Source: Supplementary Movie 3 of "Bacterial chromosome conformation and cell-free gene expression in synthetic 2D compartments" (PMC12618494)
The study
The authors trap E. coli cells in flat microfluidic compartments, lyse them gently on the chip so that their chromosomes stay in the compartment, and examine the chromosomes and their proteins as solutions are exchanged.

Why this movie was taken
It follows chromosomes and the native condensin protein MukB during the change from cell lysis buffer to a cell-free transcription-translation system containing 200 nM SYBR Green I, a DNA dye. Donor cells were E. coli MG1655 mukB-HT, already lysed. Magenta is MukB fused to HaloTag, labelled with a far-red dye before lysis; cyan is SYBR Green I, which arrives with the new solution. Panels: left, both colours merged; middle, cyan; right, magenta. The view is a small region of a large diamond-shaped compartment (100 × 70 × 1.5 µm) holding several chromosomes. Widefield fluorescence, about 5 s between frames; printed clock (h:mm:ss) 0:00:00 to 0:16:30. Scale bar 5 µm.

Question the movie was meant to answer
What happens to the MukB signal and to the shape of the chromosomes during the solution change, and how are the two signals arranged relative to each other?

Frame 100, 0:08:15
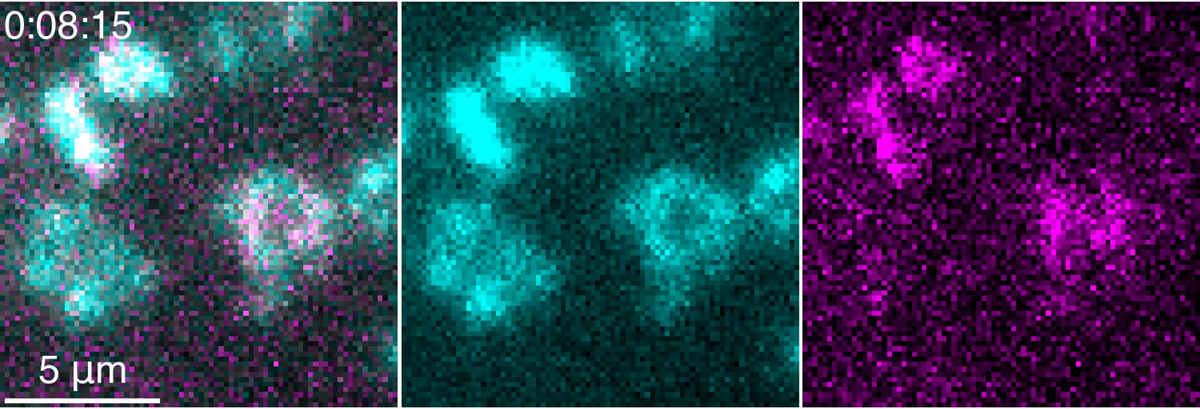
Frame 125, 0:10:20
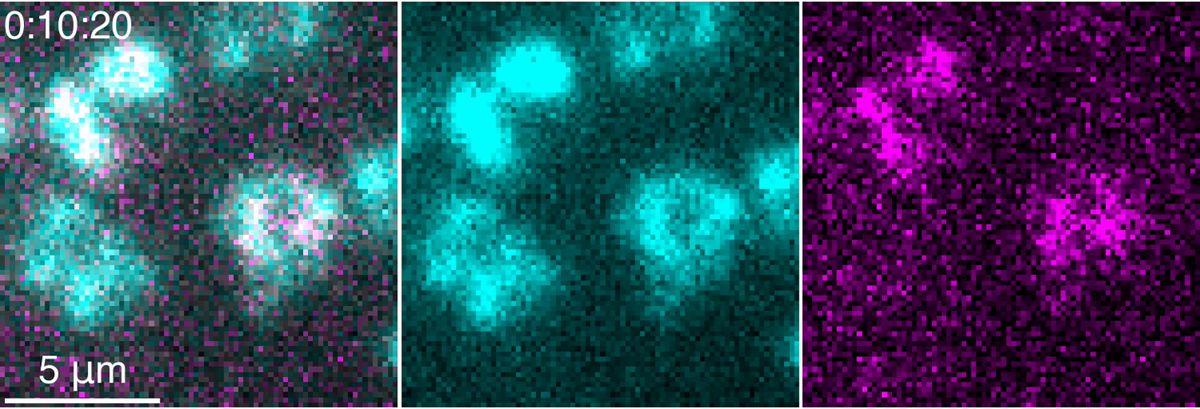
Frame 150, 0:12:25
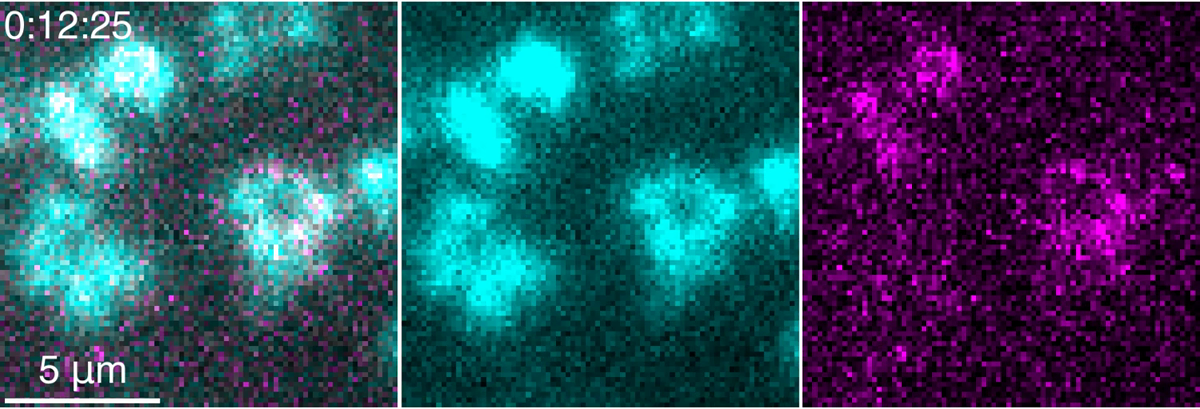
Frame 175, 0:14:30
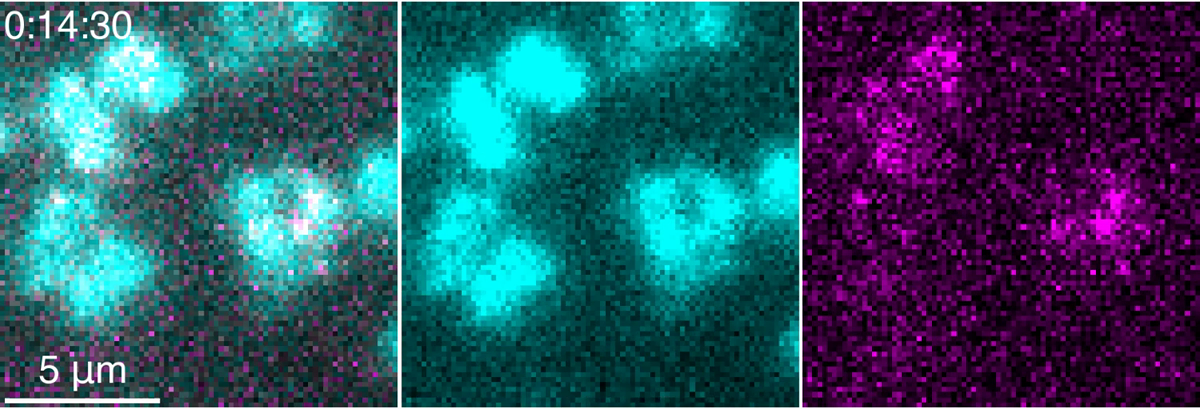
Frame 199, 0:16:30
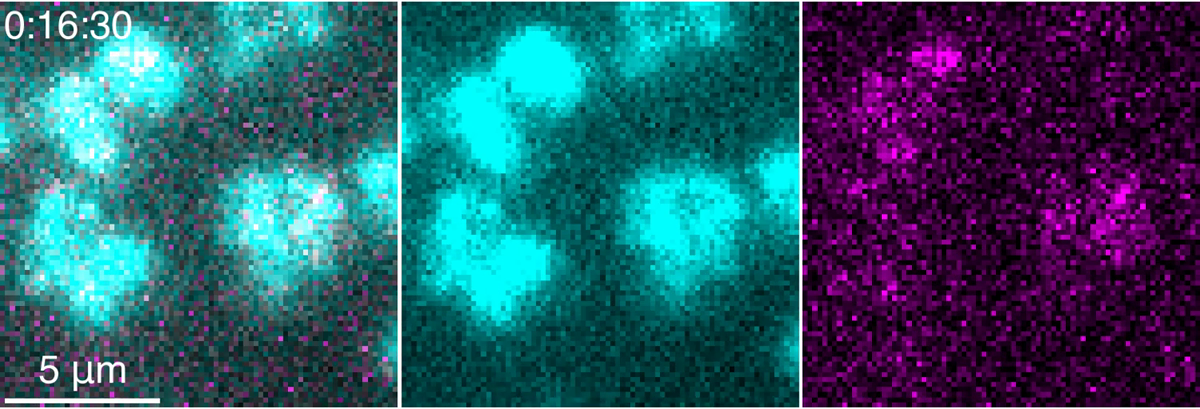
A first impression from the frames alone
Retained MukB becomes one-sided on a chromosome whose DNA still surrounds the dim centre. Seen: MukB flanks or partly encircles the DNA-poor centre up to about 12:25. From about 12:40 it persists as one or two clusters or a streak on one side, while the other side keeps bright DNA but loses most of its MukB. The same side stays favoured to the end. Established: MukBEF is not uniform along the E. coli chromosome and is displaced from the terminus region. Inference: a stably bound, region-specific fraction may remain after weakly bound MukB is lost, or MukB-bound DNA may have clustered. Uniform bleaching would lower the signal without creating this asymmetry.

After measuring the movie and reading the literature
Condensin fades from one side of one chromosome
On one freed E. coli chromosome, the condensin MukB faded to about half on one side of a dim centre between roughly 10.5 and 13.5 minutes while clusters on the other side stayed, although the DNA on the faded side remained bright.

When cell-free extract replaces lysis buffer, MukB slowly leaves the trapped chromosomes. The tests that would settle why one side empties could not be run: there are no ori/ter marks, no z-stack, no bleaching control without exchange, and no second ring-like chromosome. What follows is one event, on 1 of 3 measured MukB-bearing bodies.

The first reader's observation is real. Around the dim centre, MukB was balanced at first (right/left 0.98), mildly right-biased from frame 46 (1.2-1.3), and 2.1-2.2 after frame 150, while the DNA ratio moved only from 1.01 to 1.11. Shifting the centre changed the value but not the rise, in 9 of 9 positions. The left sector fell around 11:45, about 140 s from 10 to 90%. Three of three right spots kept their signal, two of two left spots halved, and the tail was lost. The missing signal did not turn up on the right. The lower-left DNA stayed among the brightest parts as its MukB halved. Bleaching, bleed-through, background and clipping do not explain this; loss of focus is unlikely but not excluded.

The interpretation is only partly supported. Retention of some stably held MukB agrees with the paper's own 27-30%. Region-specific retention is untested. Clustering of MukB-bound DNA is disfavoured by the budget, although two right spots did brighten. With 2-9 clusters per chromosome, unequal survival by chance would often leave one side richer: 65% of simulated cases reached 2.1-fold, assuming all-or-none loss. In Movie 2, without extract or dye, six spots on one chromosome kept between 0.29 and 0.89.

I first read the left-side fall as clusters dispersing together after a plateau. The added test does not support that. The upper-left spot falls late and fairly sharply, but the lower-left one fades gradually; a clear delayed fall is 1 of 10 fixed spots. The wide left area also dips and recovers before the fall, perhaps fed by the shrinking tail. That idea is kept only as a low-probability case.

The paper reports averaged loss and retained clusters, not this event. Its Fig. 4c seems to show this chromosome before the loss (by eye). The nearest independent result is purified MukB washing off lambda DNA and leaving stable clusters (PMC9234588). This is a new case of a known kind, and a modest one. Single-spot traces over the chromosomes already filmed would show whether it is more.

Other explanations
1. Region-specific retention (first reader): about 10%. For: MukB overlaps ori in 93% and ter in 3.8% of widened living cells (PMC10020239). Against: left and right started equal (0.98). Untested: no ori/ter marks.
2. MukB-bound DNA moved or clustered to the right: about 8%. For: dim centre shifts slightly, tail retracts, two right spots brighten 1.27x and 1.67x. Against: right-half total does not rise.
3. Left clusters left focus in the 1.5 µm deep compartment: about 10%. Against: wide-area signal is lost and left DNA stays as sharp. Not excluded without z.
4. Local displacement or damage by SYBR Green/blue light: about 4%. Against: right side carries equal dye without loss.
5. Bleaching, bleed-through, clipping, illumination, channel shift: about 3%. Against: checks above. For: the upper dense body's MukB-DNA centroid also drifts right about 0.2 µm; the rod's does not.

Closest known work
PMC12618494 (source, opened): same movie; partial, slow MukB loss and retained clusters, averaged. 
PMC9234588 (opened in passages; nearest independent result): purified MukB on lambda DNA; after MukEF/ATP most MukB washes off, some stable clusters remain. Same: unequal loss with retained clusters. Differs: not a native whole chromosome.
PMC10020239 (opened in passages): uneven MukBEF around toroidal chromosomes in living cells; steady placement, not loss.
PMC7163298 (opened in passages): MukBEF axial cores, about 65 s residence in vivo.
PMC13539107 (opened in passages): eukaryotic SMC-DNA clusters dissolve when protein is removed or salt raised; not MukB.
PMC4738335 (abstract from search only): MatP displaces MukBEF from ter.
Left as new: only one spatially resolved example of one-sided loss on a native chromosome in extract.

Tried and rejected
Rejected as main cause: uniform bleaching, bleed-through, clipping, repeated frames, simple transfer to the right.
Went against my first reading: (1) 'clusters go together as units' is dropped, since the lower-left spot fades gradually and delayed sharp loss is 1 of 10 fixed spots; (2) the left plateau is not clean in the wide ROI; (3) mild right bias existed from frame 46; (4) the upper body and rod spots show no clear delay, except a slow late fall in the lower rod (BIC gain 11, width at its limit).
Failed test: moving-spot tracking merged both left spots into one position and all right spots into one, so those traces are not used. Movie 2 fitted drops near frames 97-98 are abrupt in several spots at once; frame 105 looks blurred, so they may be focus changes.

